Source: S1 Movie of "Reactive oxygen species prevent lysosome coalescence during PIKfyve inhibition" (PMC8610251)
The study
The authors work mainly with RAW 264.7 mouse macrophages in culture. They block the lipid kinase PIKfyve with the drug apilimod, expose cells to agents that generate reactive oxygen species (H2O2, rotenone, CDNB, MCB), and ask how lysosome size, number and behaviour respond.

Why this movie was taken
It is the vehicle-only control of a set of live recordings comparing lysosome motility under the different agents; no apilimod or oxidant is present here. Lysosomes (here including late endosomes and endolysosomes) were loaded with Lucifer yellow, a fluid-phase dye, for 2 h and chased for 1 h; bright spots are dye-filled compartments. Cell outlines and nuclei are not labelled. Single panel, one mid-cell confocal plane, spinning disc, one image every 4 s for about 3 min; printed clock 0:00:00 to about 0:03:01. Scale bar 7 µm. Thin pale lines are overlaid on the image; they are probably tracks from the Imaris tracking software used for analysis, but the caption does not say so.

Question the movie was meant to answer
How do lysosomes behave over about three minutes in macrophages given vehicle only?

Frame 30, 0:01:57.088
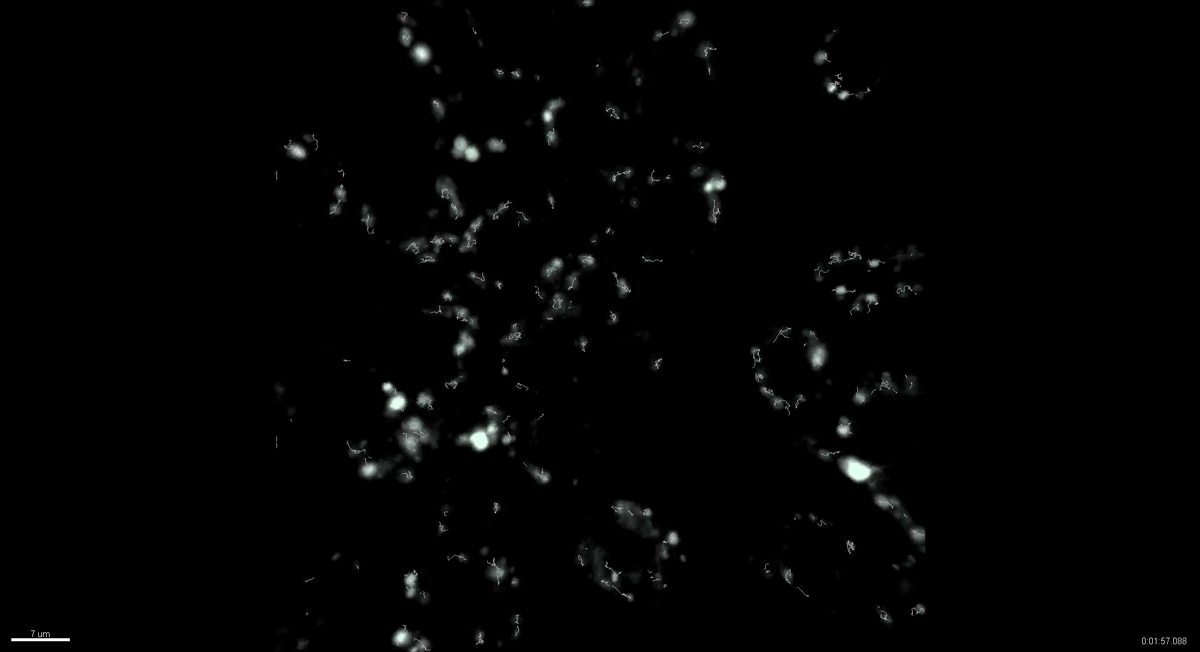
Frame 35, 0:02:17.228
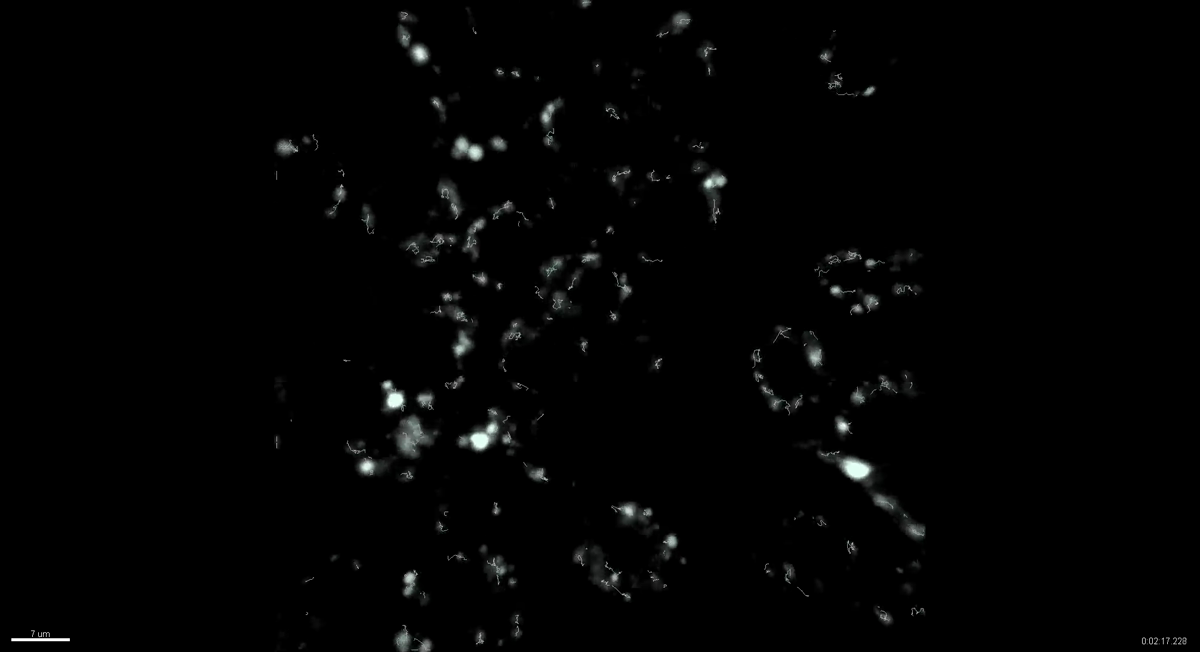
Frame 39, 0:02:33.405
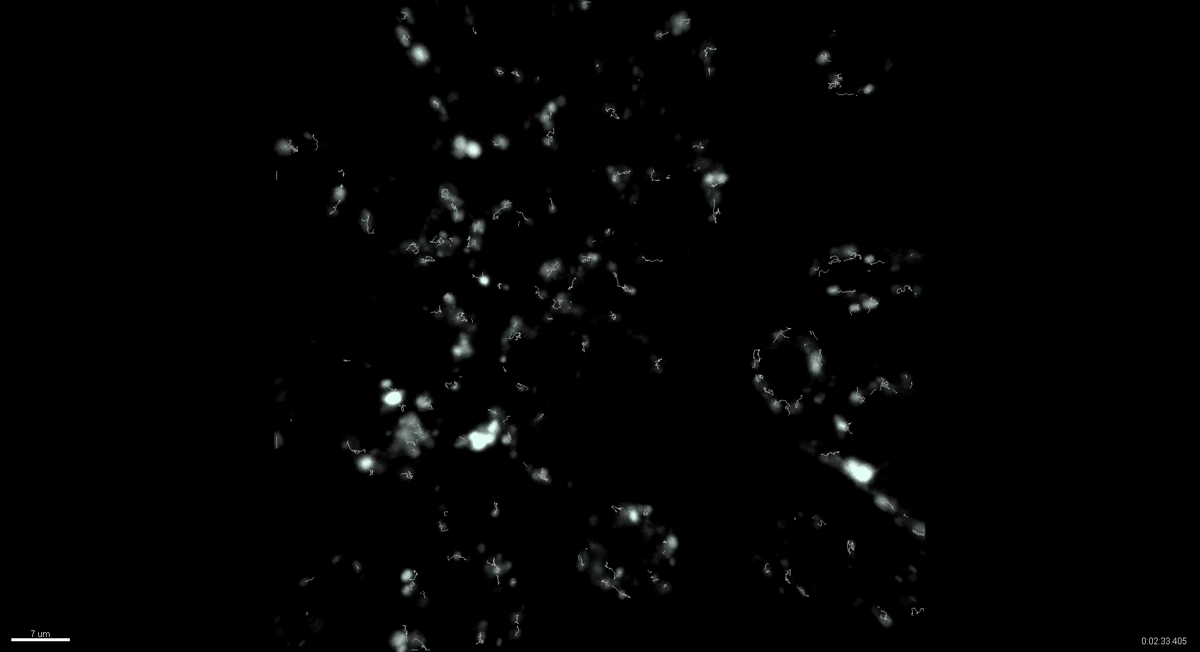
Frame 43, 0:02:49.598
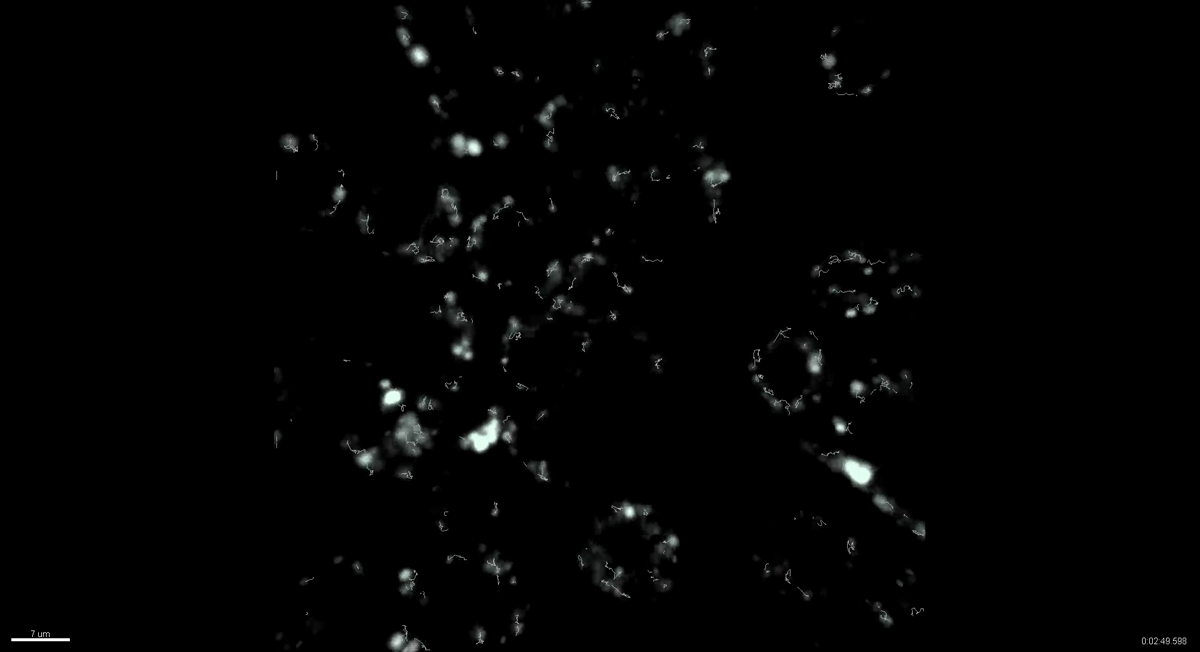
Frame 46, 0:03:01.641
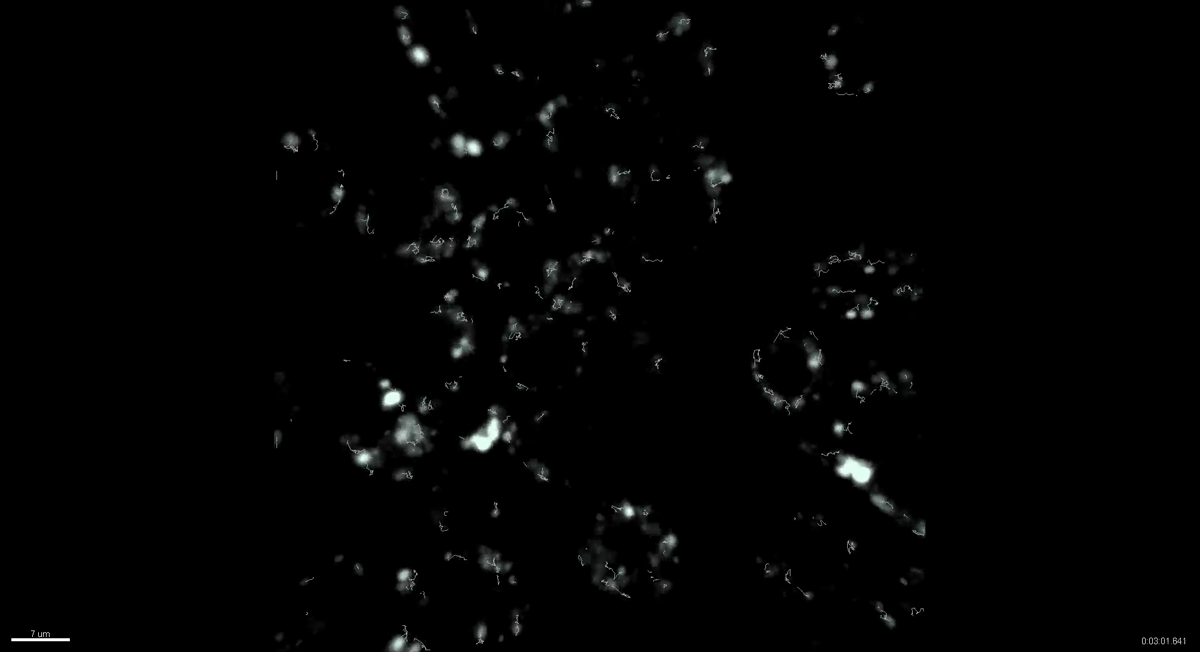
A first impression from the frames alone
A thin curved thread about 4 µm long bridges two lysosome groups and lasts to the end. Frames: scattered faint spots resolve into a nearly continuous curved line by about frame 39. It is still present at the last frame, although fainter in places. Established knowledge: lysosomes can form motor-drawn tubules, and PIKfyve activity is linked to membrane retrieval and fission. Inference: this is probably a dye-filled tubule, and it is the only structure here that directly suggests a route for dividing or connecting lysosomes in control cells. It lasts about half a minute without visible scission, so it could be a stable connection between the two groups.

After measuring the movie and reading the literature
One faint thread between two lysosome groups
In one untreated macrophage recording a very faint curved thread of dye about 4 µm long spans the gap between two lysosome groups for the last half minute, most likely an ordinary lysosome tubule, but whether it truly connects the groups was not and cannot be tested here.

First, what could not be done: no membrane marker, bleaching, z-section or uncompressed image exists for this movie, so whether the thread has one lumen or joins both groups is untested. The count is one thread in one movie.

Macrophage lysosomes are mostly round but can be drawn into tubules, one proposed way to divide them. The reader saw such a thread in the vehicle control and suggested a stable bridge.

The thread is real image signal. No grey level joins the two groups in 37 of 37 earlier frames; they are joined in 9 of 9 final frames, though at grey 8 of 255 or above in only 4. A second detector recovers a line 3.5 µm long with no overlay overlap. The pale tracks are static and none lies there, and the field does not drift sideways.

The start is less certain. Frames 13, 25 and 37 jump in all four movies so tested, as compressed-video keyframes would, and faint objects break up and then merge after each (281 to 191 objects over frames 37-41 here). Beads along nearly the same line appear at frames 13 and 25 and fade. So the thread, or a path of vesicles, may be older than it looks, and spots 'resolving' into a line is partly how the file behaves. Against compression making the bridge, lasting gap-filling was no commoner after keyframes (20 of 767 gaps) than mid-cycle (29 of 716), although that test missed this very thread and is therefore weak.

My reading is a thin dye-filled tubule extending from a stub on the hooked group, about 60%. A file of small vesicles is about 28%, and entry of an existing structure into the focal plane about 10%. Against stability, the line shifts, dims to grey 4 and is rearranged at frame 46. 'Stable connection' and the PIKfyve link remain conjecture.

Other elongated faint structures occur in 2 of 4 other movies opened, vehicle S14 and H2O2 S2, but a clear two-ended bridge in 0 of 4. Single movies with different display scaling allow no treatment comparison.

The paper uses this movie only for speed, track length and displacement; no figure opened shows the thread. Frequent laser exposure raises ROS in these cells, so even this control may be mildly stressed. The nearest paper opened, PMC6913987, shows LPS-induced lysosome tubules in RAW cells by similar methods. What remains is one weak example in an unstimulated culture.

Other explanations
1. A row of separate small vesicles on one curved track, merged by optical resolution and inter-frame coding; about 28%. For: beads at keyframes and object merging afterwards. Against: no excess of sustained gap-filling after keyframes (20/767 against 29/716, a check, which missed the positive control); coarse keyframe coding can itself break a faint line into beads.
2. An existing tubule or cell margin moving into the focal plane; about 10%. For: one plane; the lower group becomes hazier from about frame 34. Against: no lateral field drift, which does not exclude axial movement.
3. Tracking overlay or pure codec invention; about 2%. Against: checks.

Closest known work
Nearest opened: PMC6913987 (passages). RAW macrophages and primary phagocytes; LPS turns punctate endolysosomes into motor-drawn tubular networks, seen with fluid-phase dye and spinning disc; cites earlier RAW work with motile tubules. Same: cell type, dye method, tubules. Differs: LPS-activated, extensive networks. Left as new: only a single faint tubule-like thread between two groups in an unstimulated culture.
Not opened, abstract openings only: PMC12459091 (LRRK2/JIP4/RILPL1 tubules from damaged lysosomes); PMC8186482 (tethers and pores between late endocytic organelles in HeLa by EM); PMC8203412 (Rab10 endocytic tubules in RAW264, a different compartment and possible alternative identity).

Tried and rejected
Overlay: rejected. Lateral drift: rejected. First ridge detector: merged the thread with whole groups, counts not used. Zero-to-bright pixel rate: higher after keyframes than mid-cycle in S14 and S2, slightly in main, lower in S6; not decisive. Gap-filling null: went against compression as the cause of lasting bridges, but its minimum-gap rule measured along the shortest separation did not capture this thread, so it is weak. My earlier emphasis on compression as the source of the line is narrowed to timing and beading. An S14 candidate at x785,y95 was empty. No treatment comparison was made: one movie each and different display scaling.

